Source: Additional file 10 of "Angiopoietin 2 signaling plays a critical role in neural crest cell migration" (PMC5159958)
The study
The authors film cranial neural crest cells and endothelial cells together in the heads of living quail embryos, and raise or lower angiopoietin 2 (Ang2), a secreted ligand, in the neural crest to test what it does.

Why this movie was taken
It is the loss-of-function condition. A transgenic Tie1:H2B-EYFP quail embryo had its premigratory neural crest electroporated with an Ang2-shRNA vector. Magenta marks cells carrying the vector; green marks endothelial cell nuclei. Single panel, confocal time-lapse of a whole embryo in culture at the level of rhombomere 4, beginning at stage HH10. Printed labels in the first frame: R4 and neural tube (left), OV (otic vesicle, lower part), and a magenta arrow marked neural crest pointing right, away from the neural tube. Z-stacks were taken every 8 min according to the methods; the printed clock runs from 0 to 13 h 52 min. Scale bar 30 µm. The exact viewing angle is not stated for this movie.

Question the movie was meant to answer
How do neural crest cells and endothelial cells move and become arranged when Ang2 is knocked down in the neural crest?

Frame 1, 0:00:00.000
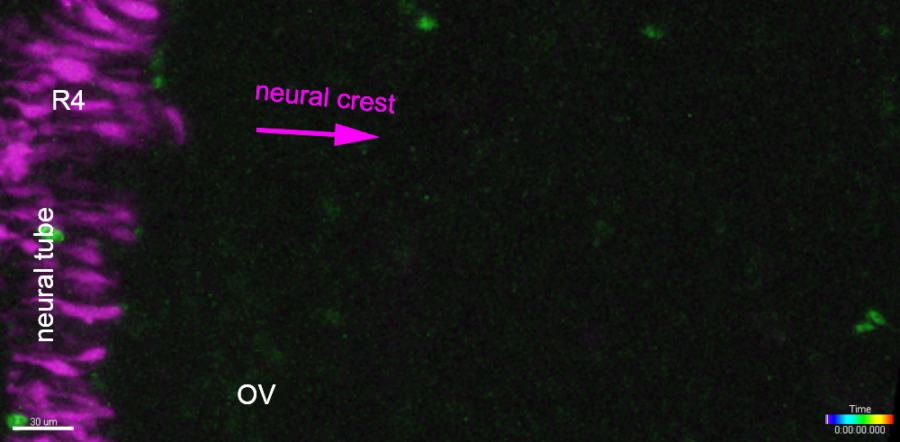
The hindbrain at rhombomere 4 is just beginning to release neural crest into a head that has few visible blood vessel cells. In bird embryos, crest cells leave the dorsal neural tube here, lose their epithelial attachments and migrate as a stream in front of the otic vesicle toward the second branchial arch. Endothelial cells, which arise from mesoderm, meanwhile move through the same mesenchyme and assemble into vessels. Ang2 could link the two populations: it is a secreted ligand of the endothelial receptor Tie2, and elsewhere it loosens or stimulates endothelium depending on context. Knocking it down in the crest tests whether endothelial cells need this signal and whether the crest's own migration suffers.

At this moment, nearly all vector-carrying cells are still in the neural tube, many elongated across its wall as neuroepithelial cells are. One curved cell at the r4 margin is probably starting to emerge, and the path ahead holds no clearly labelled crest. The Tie1 reporter marks only scattered endothelial nuclei, a few beside or overlying the tube and others far out laterally, with no vessel-like arrangement. The vector label shows which cells received the shRNA, not how much Ang2 remains.

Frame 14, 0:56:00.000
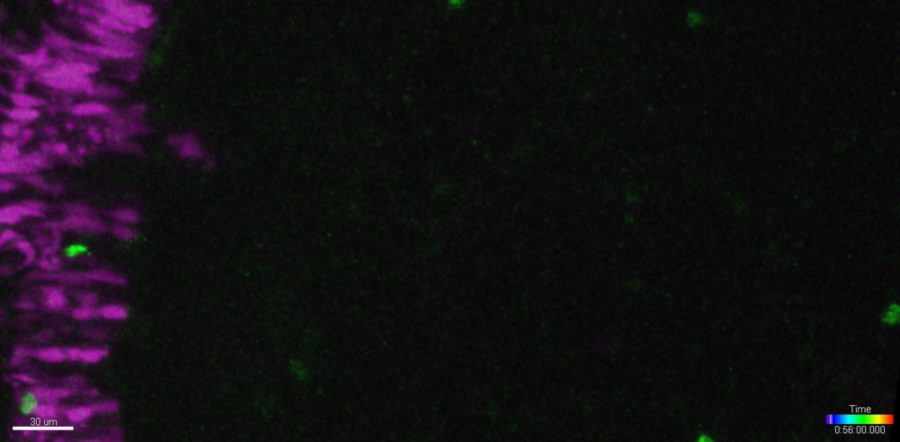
The first labelled crest cell has now left r4, confirming the earlier guess, so Ang2-shRNA delivery has not blocked this cell's exit. It began as a curved cell against the tube margin, separated from it, and now lies beyond a clear gap with a tapered end pointing outward and slightly toward the otic level. It has advanced only about 10–15 µm in 56 min, and no others have followed. Its form fits a newly mesenchymal cell extending a protrusion. Its dimming may mean it is moving deeper.

Within r4, small round labelled bodies have appeared among the elongated cells. They could be rounded or blebbing cells, or fragments of dying ones; the vector label cannot distinguish these.

Endothelial cells are moving without visible contact with crest. One nucleus overlying the tube shifts laterally and changes shape, while the distant nuclei shift outward together, so tissue movement probably contributes alongside migration. They remain scattered, with no vessel-like arrangement.

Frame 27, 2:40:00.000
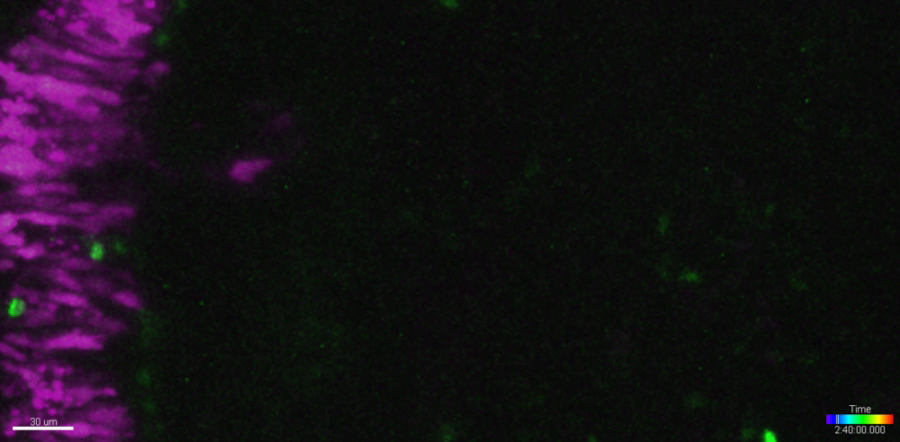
The leading Ang2-shRNA crest cell has moved from detachment into directed migration, and a second labelled cell travels with it, so individual treated cells can still move outward. The first cell paused beside r4, losing its tapered protrusion, then repolarised after about 1:50 and advanced in a burst; its net gain is about 30 µm. This stop-and-go probably reflects repeated protrusion and adhesion. The second, fainter cell separated beside it at 1:28 and then outpaced it. It may be a daughter cell or a neighbour emerging from another depth. Most labelled cells remain in the tube.

Endothelial cells are also migrating. One nucleus overlying the tube travelled nearly 50 µm away from the otic level, while neighbouring neural cells shifted little. Far lateral nuclei moved at different rates, some leaving the field, which weakens the shared-drift explanation. Faint nuclei along the tube margin could be an early perineural population, but they form no visible vessel and none contacts the crest cells.

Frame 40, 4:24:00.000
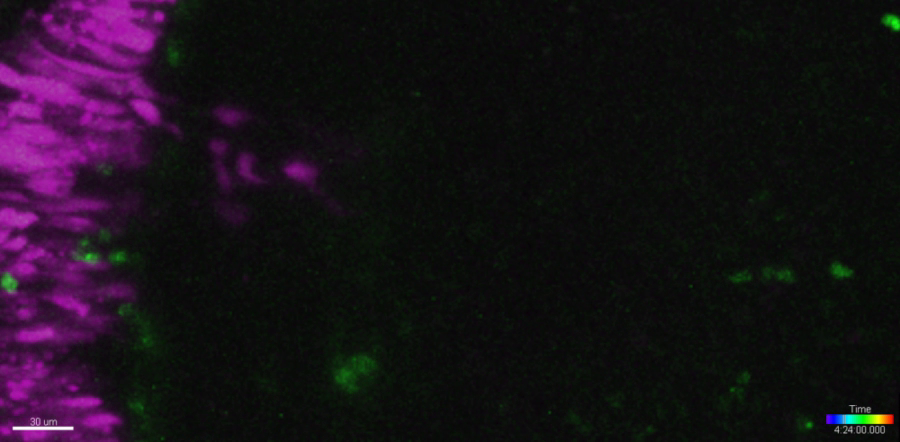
The Ang2-shRNA crest has begun to form a small stream, so treated cells still leave r4 and follow one another. Two more cells emerged from nearly the same stretch of tube margin by 3:28. A third then pushed a tapered tip outward but remained at the margin. The followers covered more ground than the bright leader, which gained about 25 µm and extended several protrusions, so the group has tightened; a much fainter cell or process stays about 25 µm ahead of it until 4:16. Thin processes between some cells suggest contact, though not whether it guides them. One follower now appears as two bodies, either by division or by overlapping cells separating.

Endothelial cells are also gathering. The distant nuclei keep moving outward at different speeds, one overtaking its neighbours by travelling about 75 µm, and three now lie in a loose row. This could be an early cord or simply a shared route. A broad patch of Tie1 reporter has brightened since about 3:20, about 100 µm from the leader, probably several nuclei rising into focus or gaining signal. It lies about as far from the tube as the dorsal aorta marked in the study's companion movies, so it is probably endothelium gathering at or above that vessel. Endothelial cells do not yet contact the migrating crest.

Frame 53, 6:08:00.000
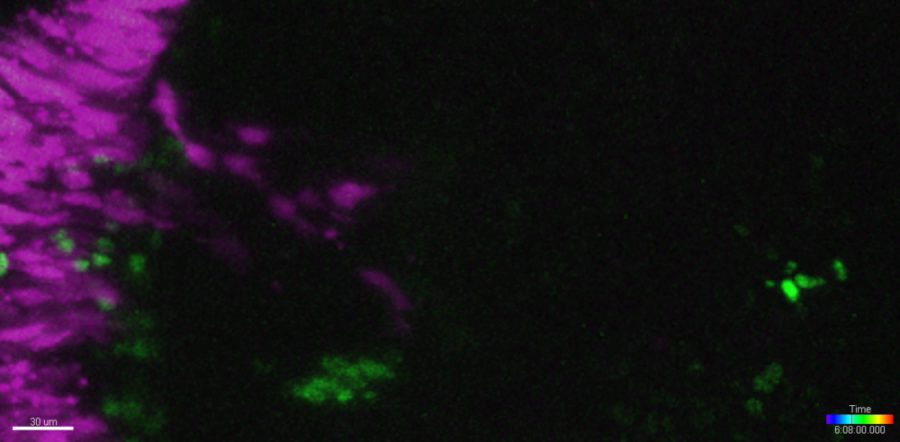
The Ang2-shRNA crest is now a longer stream with exchanging positions. The follower nearest the otic level migrated about 80 µm, mostly after 4:56, and overtook the old leader, which gained only about 25 µm. Its bent leading end now lies roughly 15–20 µm from the large endothelial patch. The cell waiting at the r4 margin detached by 5:36, and another emerged behind it; they now form a head-to-tail chain joined by a thin process. Fainter treated cells, probably deeper, extend from the margin nearer the otic vesicle.

Endothelial cells are approaching too. A Tie1-positive nucleus overlapped the departing crest cell at 5:20 and others stay beside its path, although different depths could mimic contact. The patch has spread to about 50 µm, through gathering, division or movement into focus. Laterally, the loose row broke up, so it was not yet a stable cord; one bright nucleus entered from the otic side and travelled about 60 µm in 48 min to join a cluster.

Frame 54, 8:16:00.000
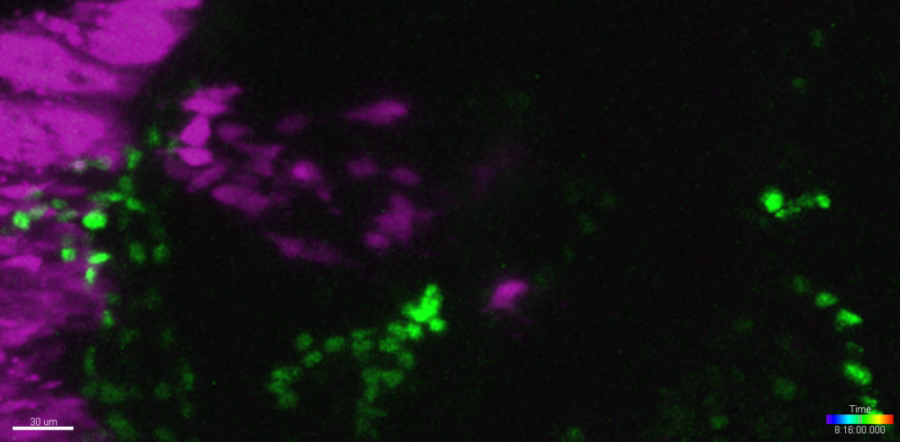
The Ang2-shRNA crest is now emerging in numbers. The film skips from 6:08 to 8:16, so only the outcome of these two hours is visible and individual cells cannot be followed across them. Separated labelled cells have roughly doubled, crowding beside the r4 margin and fanning out about 85 µm wide, so the chain has become a broad stream. Its front is uneven: one compact cell, possibly the formerly bent follower now about 60 µm farther out and called the leader below, is alone ahead, while most others lag. Many are elongated or multipolar with tapered ends, as expected of cells crawling through mesenchyme.

Endothelial cells have meanwhile assembled. Where the patch lay, many Tie1-positive nuclei form a branched, cord-like row, the first clearly vessel-like arrangement near the crest, probably sprouting from the dorsal aorta region. Its crowded outer end lies about 35–40 µm obliquely beyond the patch's former edge, outward and away from the otic level; collective migration, division or recruitment from other depths could each have carried it there. The leader lies beyond this end, and the stream lies alongside the cord rather than mixing with it. More nuclei also line the tube margin, reaching the newly emerging crest, and lateral nuclei form another loose row. Knockdown therefore does not abolish either process here, but one treated embryo cannot reveal subtler defects.

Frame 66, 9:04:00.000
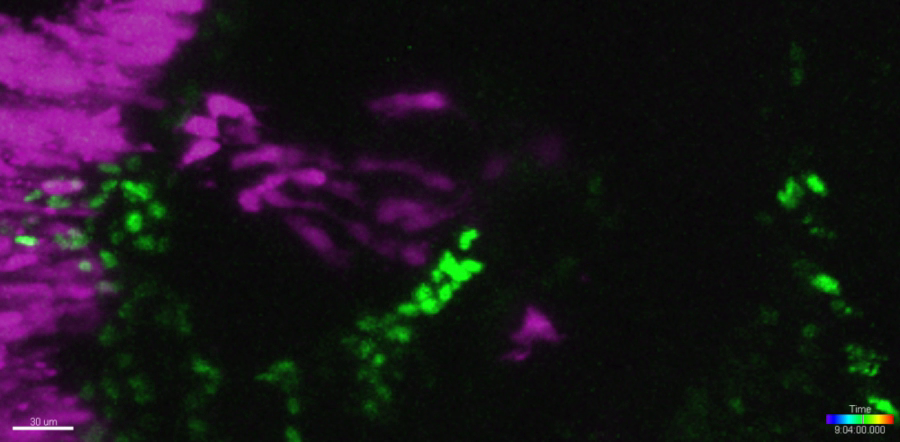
The endothelial cord is now advancing into the route of the Ang2-shRNA crest. Its crowded Tie1-positive tip climbed about 30 µm obliquely, away from the otic level and outward, and now lies within roughly 10 µm of the stream's nearest labelled cells, although different depths could exaggerate this. By 9:04 one nucleus precedes the tip, suggesting a leading cell with followers. The branch nearer the tube stayed behind and separated, so the cord narrowed to one main file while still remodelling.

The stream continues outward: cells stretch into roughly parallel spindles, and faint, probably deeper ones reach about 20–30 µm farther. The former leader, which the authors' printed label calls an isolated cell, lies beyond the cord, veering toward the otic level. It became two-lobed, extended a long bent process, then contracted to a broad, pointed form, gaining only about 20 µm. This probably reflects repolarisation without stable neighbours; division is possible but unproven. Beside r4, perineural endothelial nuclei are clustering near the emerging crest. In the study's companion embryos without the vector, an endothelial file also comes to lie along the otic side of the r4 stream, so this approach need not result from reduced Ang2.

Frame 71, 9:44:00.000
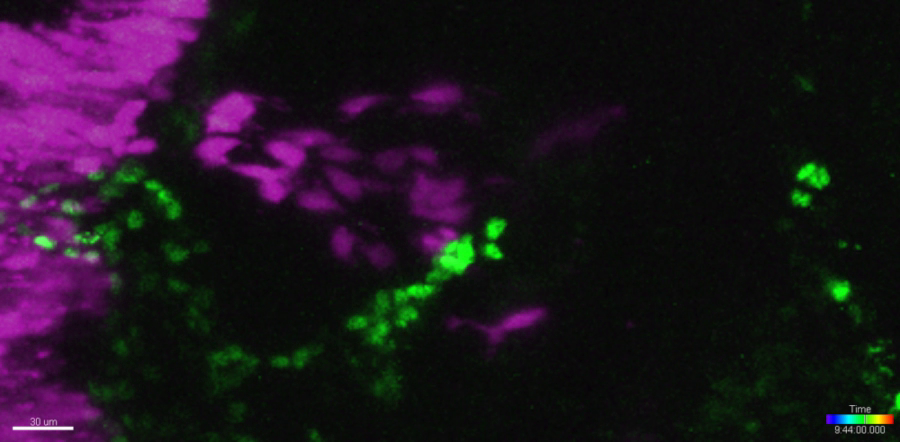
The endothelial cord has slowed and is reorganising its tip where it meets the Ang2-shRNA crest. Two Tie1-positive nuclei now precede the crowded head, side by side, and the foremost has gained only about 12–15 µm in 40 min. Behind it, a rounded treated crest cell edged outward until it overlapped the head by 9:44. This is the closest encounter yet, though depth could still mimic contact.

Neighbouring crest cells stretched outward past the head, then shortened into a broad cluster, while many others lost their spindle form. That could be retraction on meeting endothelium or neighbours, or simply the stop-and-go seen earlier. Migration continues elsewhere: a faint, probably deeper cell elongated and its front reached about 30 µm farther, and more cells bud from r4. The isolated former leader extended a process about 35–40 µm back toward the cord, and its body has begun to follow, shifting about 10 µm tubeward.

Nearer the tube, scattered endothelial nuclei now form a loose row toward the cord's rear, so the gap reported earlier may be closing into a network.

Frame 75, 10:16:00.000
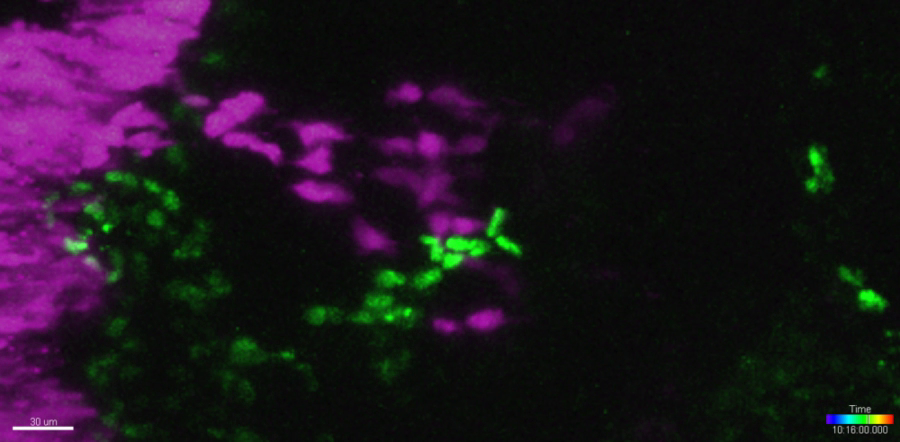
The endothelial cord is remodelling more than advancing. Its crowded head opened into a ring-like cluster by 10:00, then its nuclei stretched into rods, including the splayed leading pair, while the front gained less than 10 µm. This probably reflects cell stretching and rearrangement. Behind the head, nuclei have spaced out, and one travelled about 20 µm from the row nearer the tube to the cord's rear, supporting the earlier idea that the gap is closing.

The Ang2-shRNA crest remains beside the head without visibly retreating. Vector signal appeared within the ring, and a faint treated cell or process then emerged on its otic side, so crest may be threading through or passing at another depth. Upstream, the broad cluster separated into distinct cells, and some gained about 15–20 µm, arguing against general arrest. The faint distant cell extended, then shortened from its rear, as in crawling.

The former leader reversed direction. Its body moved along its backward process about 27 µm toward the tube by 10:00, close to the cord, became multipolar with a trailing process pointing outward, then returned about 12 µm outward by 10:16. It now appears as two bodies; division or an invisible connecting process could explain this. An isolated treated cell can thus still crawl, but without a steady direction.

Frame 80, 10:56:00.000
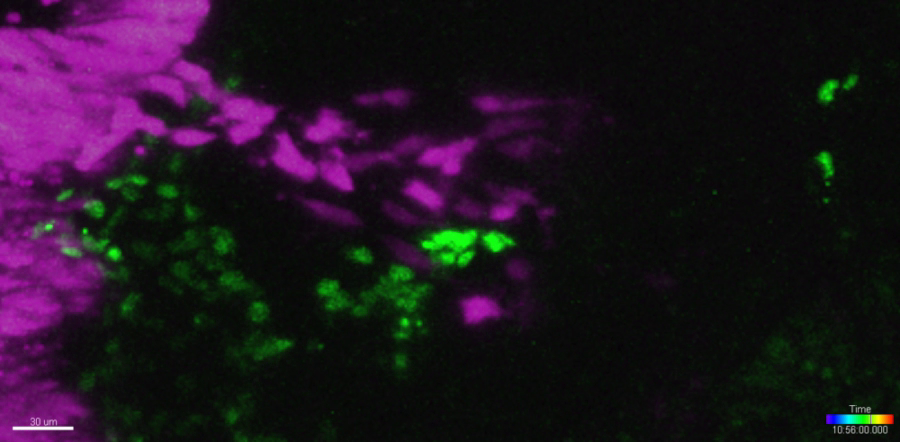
The endothelial cord has stopped advancing and broken apart behind its head, as treated crest occupies the gap. The splayed leading nuclei pushed about 6 µm farther by 10:32, their outermost point so far, then drew together and back about 10 µm as the head compacted. The nuclei linking it to the rear disappeared from the gap by 10:40. They probably joined the head or dropped back; Tie1 marks only nuclei, so cytoplasm may still bridge the gap. A faint Ang2-shRNA cell extended into it and now lies between head and rear, possibly at another depth. This weakens the idea of a consolidating network.

One crest cell abutting the head elongated and withdrew about 15 µm toward the stream, perhaps repelled on contact, while its neighbour held its place. Elsewhere the stream progresses: an outer cell advanced about 25 µm toward the slowed distant one, and more cells leave r4 as an oblique chain. The former leader's two bodies became one by 10:32, arguing against the division suggested earlier.

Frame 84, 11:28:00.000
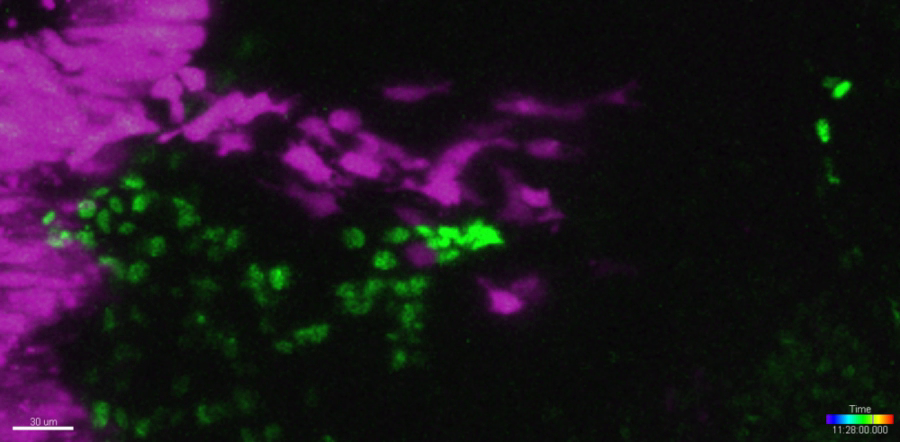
The endothelial cord is reconnecting around the treated crest cell in its gap, so the break described at 10:56 was temporary rearrangement. One Tie1-positive nucleus moved from the rear group to the head's underside, along the outer side of the Ang2-shRNA cell, while a trailing head nucleus dropped back on the other side. That crest cell shortened from a spindle to a rounded body, perhaps confined by endothelium, though depth remains uncertain. The head's front slipped back about 5 µm; its nuclei lined up in a file with a compact tip.

Treated crest is meanwhile passing the cord's end. A cell level with the tip at 10:56 extended a thin process, which by 11:12 curved around the tip toward the otic level, and its body moved about 10 µm outward, so it now lies about 15 µm beyond the tip. Behind it, two crest cells beside the head met and form a long arc, probably end-to-end contact. Farther out, a faint slender cell or process reached about 30 µm ahead. The former leader moved about 12–15 µm outward, and a looping process at 11:12 linked it to a fainter body, so it may no longer be isolated. At r4, a stretched cell thinned its tether to the tube as rounded cells bulged from the margin, so emigration continues.

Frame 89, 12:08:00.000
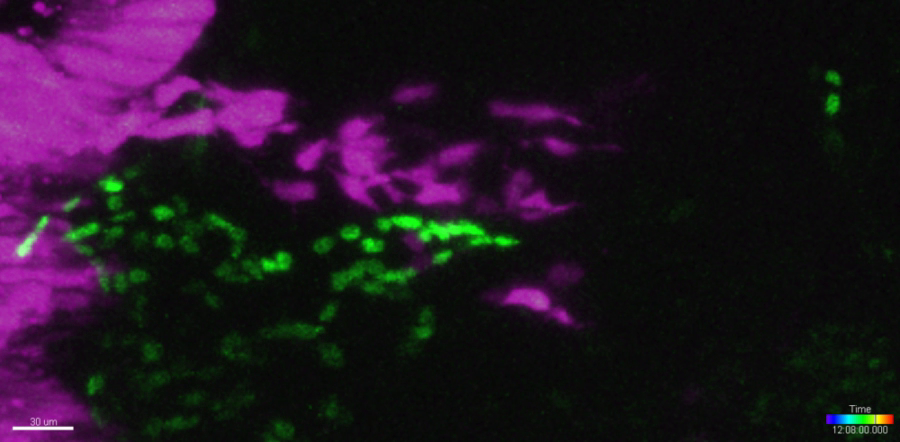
The endothelial cord is lengthening along the flank of the Ang2-shRNA stream rather than invading it. Its compact head thinned into a file about 70 µm long, mainly by 12:00, with rod-shaped nuclei stretched along its axis, but the tip gained only about 8–10 µm, so cell rearrangement probably dominates. The treated cell in the gap did not stay rounded: it narrowed and now spans crosswise toward a fainter second endothelial row, perhaps squeezing between them or lying at another depth.

The arc of crest beside the head separated by 11:44. An upstream crest cell then stretched to the cord's edge at 11:52, slid outward along it and shortened by 12:08, suggesting that treated crest can approach endothelium without crossing. The former leader repolarised, moving its body about 12 µm and extending a pointed front toward the otic level.

At r4, thick bridges replaced the thin tether as cells crowded outward, with faint Tie1 signal appearing between them. Nearby, endothelial nuclei moved over the tube and stretched into a bright rod.

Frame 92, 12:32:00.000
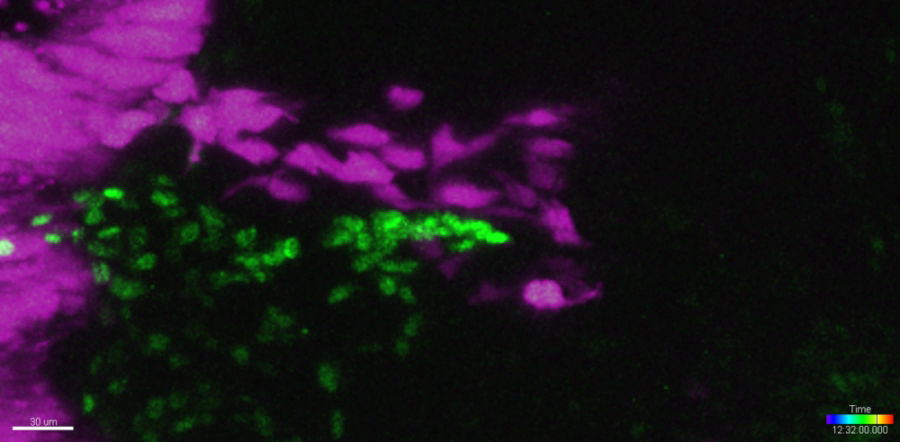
The endothelial cord is thickening instead of lengthening, so the thin file seen at 12:08 was a passing shape. Its tip slipped back a few micrometres while nuclei filled the space behind it, leaving a crowded, nearly continuous band about 90 µm long that closes much of the former gap. Rearrangement and recruitment probably contribute, but the far-lateral nuclei vanished together by 12:24, so a shift in imaged depth may add nuclei too. The faint treated cell in the gap now lies mostly on the band's otic side.

The Ang2-shRNA stream still slides along the cord's flank. Its clustered cells separated into parallel spindles, a thin process runs along the endothelial edge, and the cell beside the tip moved about 13 µm, turning toward the otic level just beyond it. Treated crest therefore seems to be passing around the tip. The former leader rounded up but kept a curved outward process: possibly entry into mitosis, or another pause before repolarising. At r4, the thick bridges narrowed as emerging cells sent out pointed protrusions.

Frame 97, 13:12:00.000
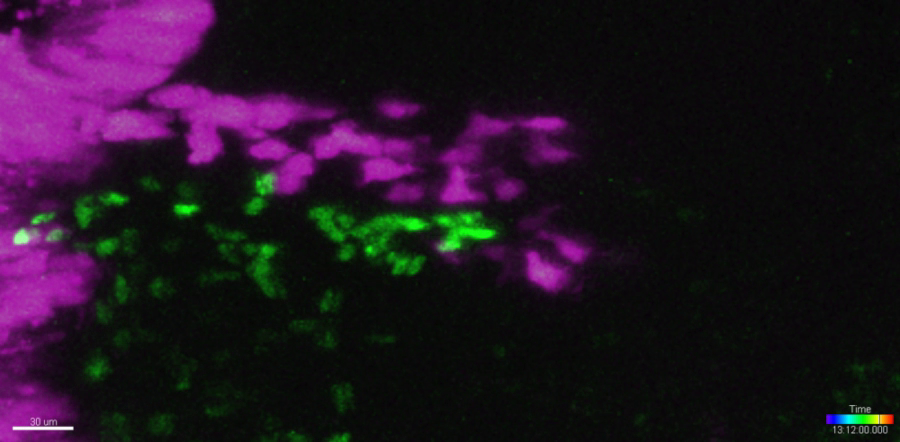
The Ang2-shRNA crest is closing around the cord's tip, which supports the earlier suggestion that cells pass around it. The cell just beyond the tip moved about 13 µm further toward the otic level, while the former leader shifted about 10 µm toward it; by 13:12 they abut, so the leader has probably rejoined other crest. It broadened and curved, then became compact and irregular again without visibly splitting, making a pause and repolarisation likelier than mitosis.

The endothelial cord still does not advance. Its head condensed by 12:48, thickened by 13:04, then loosened into rods, one overlapping a faint treated cell on the otic side. The crest cell along its flank sent a process back toward its neighbours rather than crossing.

Nearer r4, two Tie1-positive nuclei, probably from the cord's rear group, reached the stream's edge by 13:04, one touching or overlapping a treated cell that had moved toward them. Depth could mimic contact, but the boundary there is less clean. The outer stream front has stalled, although cells still crowd out of r4.

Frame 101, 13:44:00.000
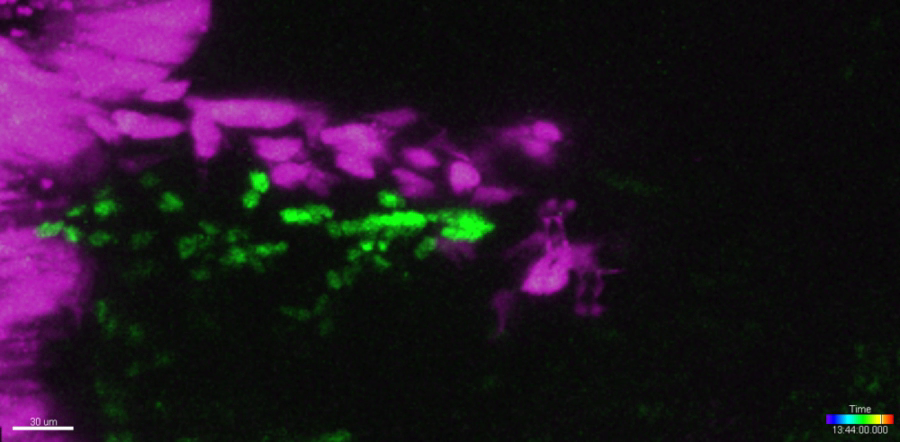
The former leader's group remains beyond the end of the endothelial cord without net migration, extending thin processes. These reach about 20–30 µm toward the stream, outward and toward the otic level, while the main body stays put and merges with its neighbour into one bright mass. Active protrusion is likely. Their branching is less certain: from 13:20 many structures, in unrelated cells and in both labels, appear as side-by-side pairs 5–10 µm apart in the same direction, as expected if the embryo shifted while each stack was scanned. Paired processes with swollen ends may therefore be single processes seen twice.

The cord does not advance, its tip staying within a few micrometres of its 13:12 position. Its nuclei look like a straight file, but endothelial nuclei near the tube are drawn out along the same axis, so part of this elongation is probably movement blur. The rear nuclei lie apart from the file, toward the tube. On the cord's otic side, a small, bright H2B-EYFP spot has persisted since at least 13:20; its partner about 8 µm away has the same offset as the other pairs, so it is no evidence of division. Its size and brightness fit a condensed, dying nucleus.

Ang2-shRNA crest beside the tip rounded up without crossing, although one endothelial nucleus now lies in the narrow gap between them. Emerging cells still crowd the r4 margin.

